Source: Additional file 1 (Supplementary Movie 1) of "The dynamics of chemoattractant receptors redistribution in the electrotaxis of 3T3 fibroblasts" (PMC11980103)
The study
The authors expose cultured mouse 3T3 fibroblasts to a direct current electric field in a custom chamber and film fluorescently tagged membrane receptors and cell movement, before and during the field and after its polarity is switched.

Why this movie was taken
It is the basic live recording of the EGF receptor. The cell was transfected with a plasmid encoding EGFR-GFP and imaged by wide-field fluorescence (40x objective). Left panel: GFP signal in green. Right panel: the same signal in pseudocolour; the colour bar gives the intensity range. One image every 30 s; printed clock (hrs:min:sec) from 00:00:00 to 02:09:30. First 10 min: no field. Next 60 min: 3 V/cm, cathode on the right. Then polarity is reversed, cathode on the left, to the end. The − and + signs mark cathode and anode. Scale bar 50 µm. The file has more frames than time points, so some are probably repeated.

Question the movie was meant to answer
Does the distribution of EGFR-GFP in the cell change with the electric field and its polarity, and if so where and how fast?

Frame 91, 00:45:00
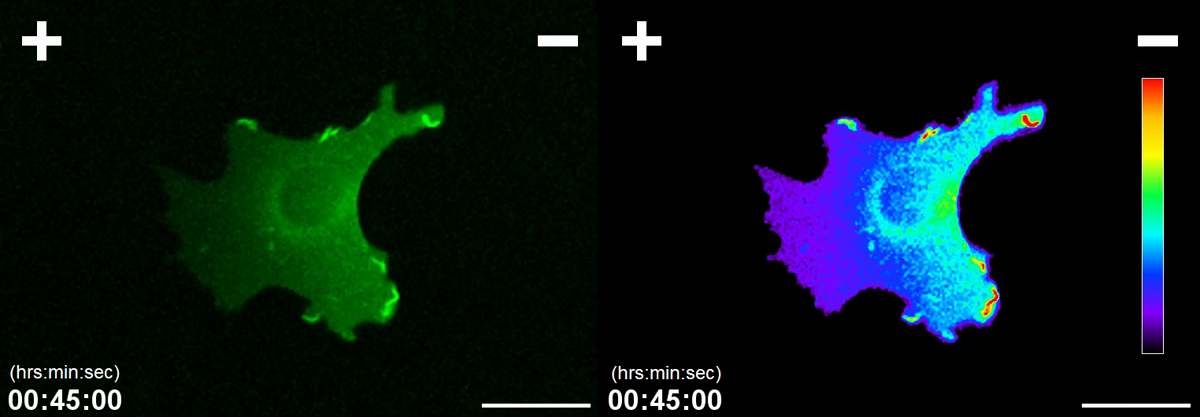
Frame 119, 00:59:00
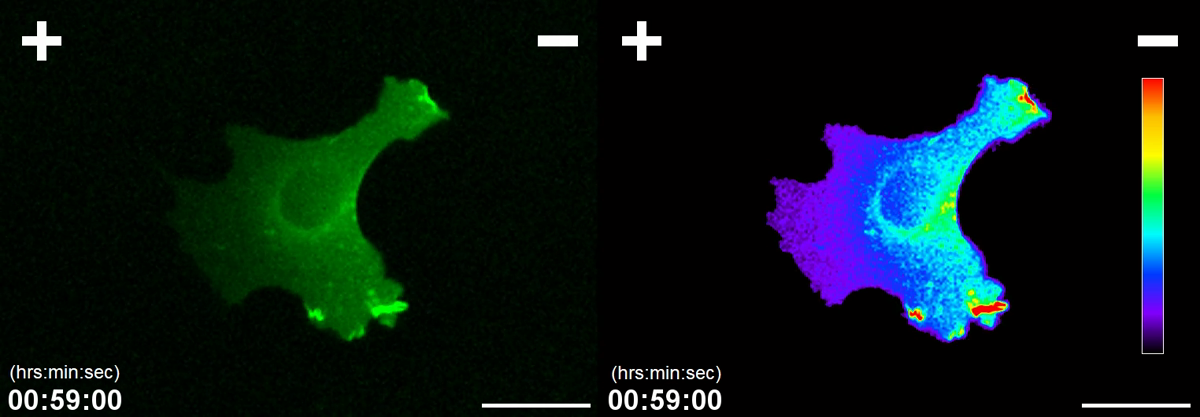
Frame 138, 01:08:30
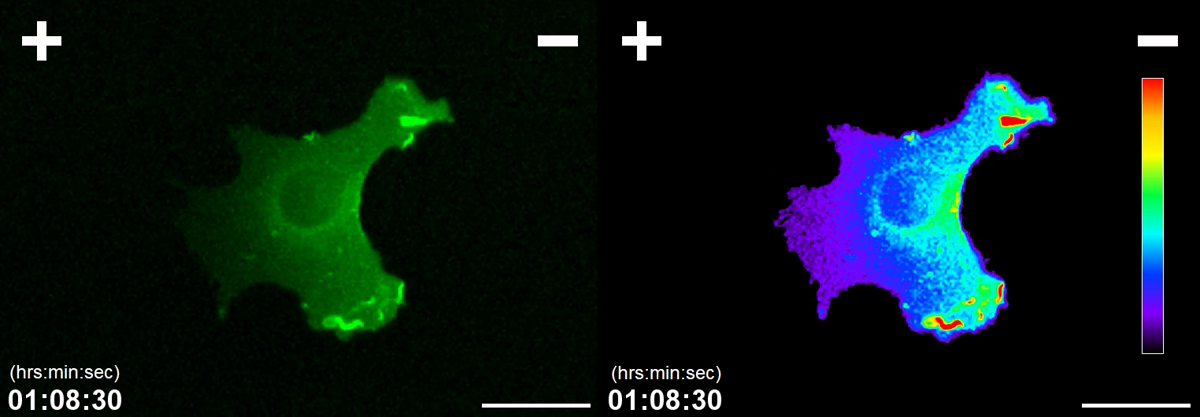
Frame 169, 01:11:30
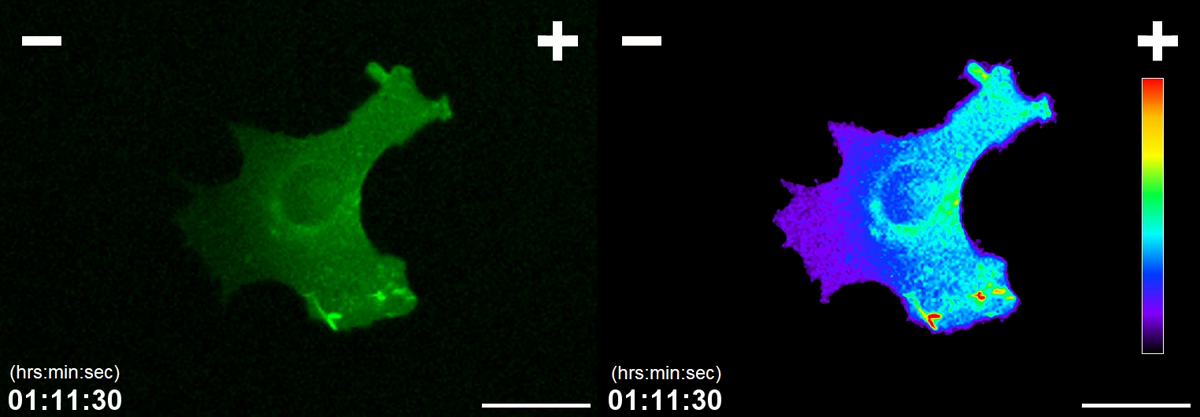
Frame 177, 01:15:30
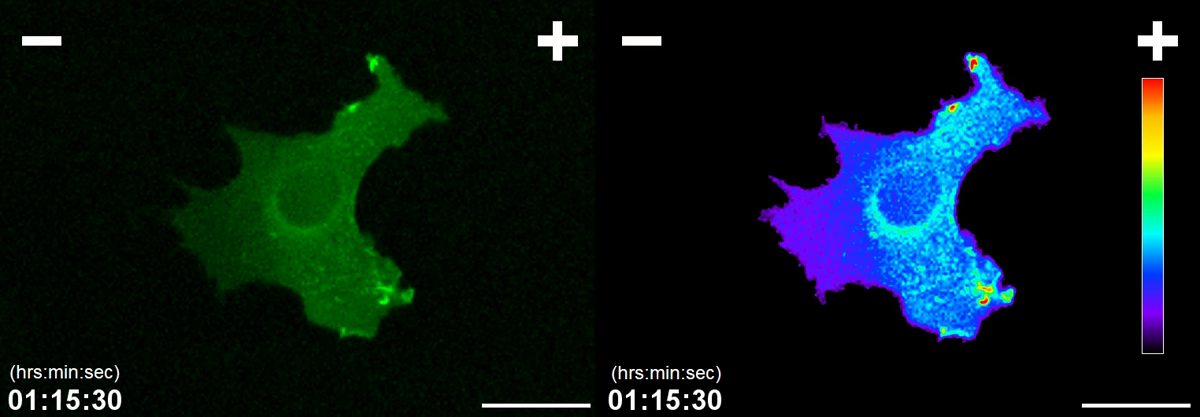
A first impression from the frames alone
The two polarities do not give mirror-image gradients: about fivefold first, only about threefold after reversal. Seen (measurements in the notes): with cathode right the ends differ about fivefold and had nearly levelled off about 40 minutes after starting from even. With cathode left they differ only about threefold some 43 minutes after crossing level. Inference: simple drift plus diffusion with sealed edges predicts a steady ratio set by distance along the field, not by whether the receiving side is a broad sheet or narrow lobes. Slower kinetics in this geometry, reduced receptor mobility or surface charge, a growing internal pool, or a weaker effective field could explain the shortfall.

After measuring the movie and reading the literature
Smaller receptor gradient after field reversal: probably unfinished relaxation
In the one cell filmed, the receptor gradient is weaker after the electric field is flipped, probably because the receptors first had to undo the opposite gradient and the film ends before they finish; a simulation with the same drift and diffusion in both periods gives a similar shortfall.

The tests that would settle the cause could not be run: a longer second exposure, a swapped polarity order, a second cell, a current record. What follows concerns one cell in one movie.

Seen: EGFR-GFP starts level along the field axis. After an hour with the cathode on the right, the right end is five to six times brighter in diffuse signal. An hour after the flip the left end is brighter by less: 3.8-fold in the outer 15%, 2.3-fold in fixed boxes. The sign holds in 3 of 3 region definitions and is not made by background, bleaching or display scaling. The idea that the first gradient had nearly levelled off does not hold: it rose until reversal, and the second was still steepening when the film stopped.

The first reader argued that drift plus diffusion gives the same steady ratio for both polarities, so the shortfall needs a cause. The premise is correct: on this outline I compute 7.3 for both. But the second period must first dismantle an opposite gradient, while the first starts from level. Simulated drift and diffusion on the moving outline, with one speed (0.75 um/min) and one diffusion coefficient (0.56 um2/s), gave 4.07 then 2.53, against 4.95 then 2.83 measured in the same bins. A free fit wanted equal drift (0.99) and no immobile pool. Swapping the order moves the shortfall to the other polarity; cell shape hardly matters.

Several results weaken this. Fitted to phase 1 alone, the model predicts a slower reversal than happened (crossing at 98 min against 90; end ratio 2.24 against 2.83). It misses both extremes. Leaving out the rightmost bin lets drift fall to 0.84 with a better fit. Single-exponential fits suggest a lower second plateau.

The model says faster transport should erase the difference. In the paper's pooled curves, read by eye, the second gradient is weaker in 7 of 9 EGFR conditions and equal at pH 8, where redistribution is fast. It is stronger in serum-free medium and for PDGFR-alpha, which is unexplained. The pH 7 curves look nearly flat by 60 min yet end lower.

The source paper plots both periods for this cell and for 17 cells (Figs 2, 3); I found no remark on the unequal ends. Drift balanced by diffusion is known physics, and a preprint reports a similar diffusion coefficient for another membrane protein (PMC11463530). The difference is real in this cell and ordinary; unfinished relaxation is its likeliest cause, at about 70%. A drift loss near 15% is not excluded.

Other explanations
1. Weaker effective field or drift in phase 2: about 12% as main cause. For: no current record in anything I read; v2/v1 falls to 0.84-0.86 when one of the two rightmost bins is dropped. Against: the full fit gives 0.99, and a 30% weaker drift fits badly (rms 0.173 against 0.098).

2. Reduced receptor mobility or altered surface charge: about 6%. Against: with D and v free in each phase, both come out higher in phase 2 (D 0.32 then 0.93; v 0.64 then 0.81), the opposite direction. These values are poorly constrained.

3. Growing internal or immobile pool: about 8%. Against: a constant uniform pool fits to zero and total signal is stable. Untested: a pool that grows was not modelled, and the perinuclear bins were left out of the fit.

4. Cell geometry, broad sheet against narrow lobes: about 2% as main cause. Against: for a uniform start it changes the 60-min ratio only from 4.2 to 4.0.

5. Imaging artefact (background, shading, bleaching, display): about 2%. Against; the sign holds in 3 of 3 region definitions. There is no clean non-receptor control movie.

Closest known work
PMC11980103 (source, opened): same cell and experiment; plots the unequal end values, with no comment on them in the passages read.

PMC11463530 (Galvanin preprint, passages opened): nearest independent paper. It treats the steady gradient of a membrane protein in a field as directed drift balanced by diffusion, with an approximately exponential profile set by v/D, and measures D 0.53 um2/s after the field is removed. Same physics and nearly the same D as my fit (0.56, itself 0.48-0.70 when bins are dropped). Differs: another protein, anodal, and the passages I read do not compare two polarities in sequence.

The Sarkar/Messerli model cited by the source and the older concanavalin A receptor electrophoresis work were searched for, not found in the open library and not read.

Left as new: only the single-cell accounting that starting state and limited time give most of the shortfall. That is an application of known physics.

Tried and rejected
- Three region definitions and background shifts: the inequality survives all of them.
- Single-exponential fits gave different apparent plateaus (x7.7 against x4.4 for outer 15%; x7.4 against x2.5 for boxes; x3.5 against x2.6 for thirds). Taken at face value these speak for a truly lower second plateau, against my reading. I do not rely on them: tau (20-32 min) is long compared with the window, and relaxation from an opposite gradient need not be a single exponential in log ratio.
- Immobile fraction and separate v: no gain. Separate D and v: small gain.
- Smaller time step: little changed (4.11 and 2.55).
- Other movies as controls: not clean enough to use.
- My first draft said serum-free and PDGFR-alpha simply do not fit; the count over all conditions is now given.

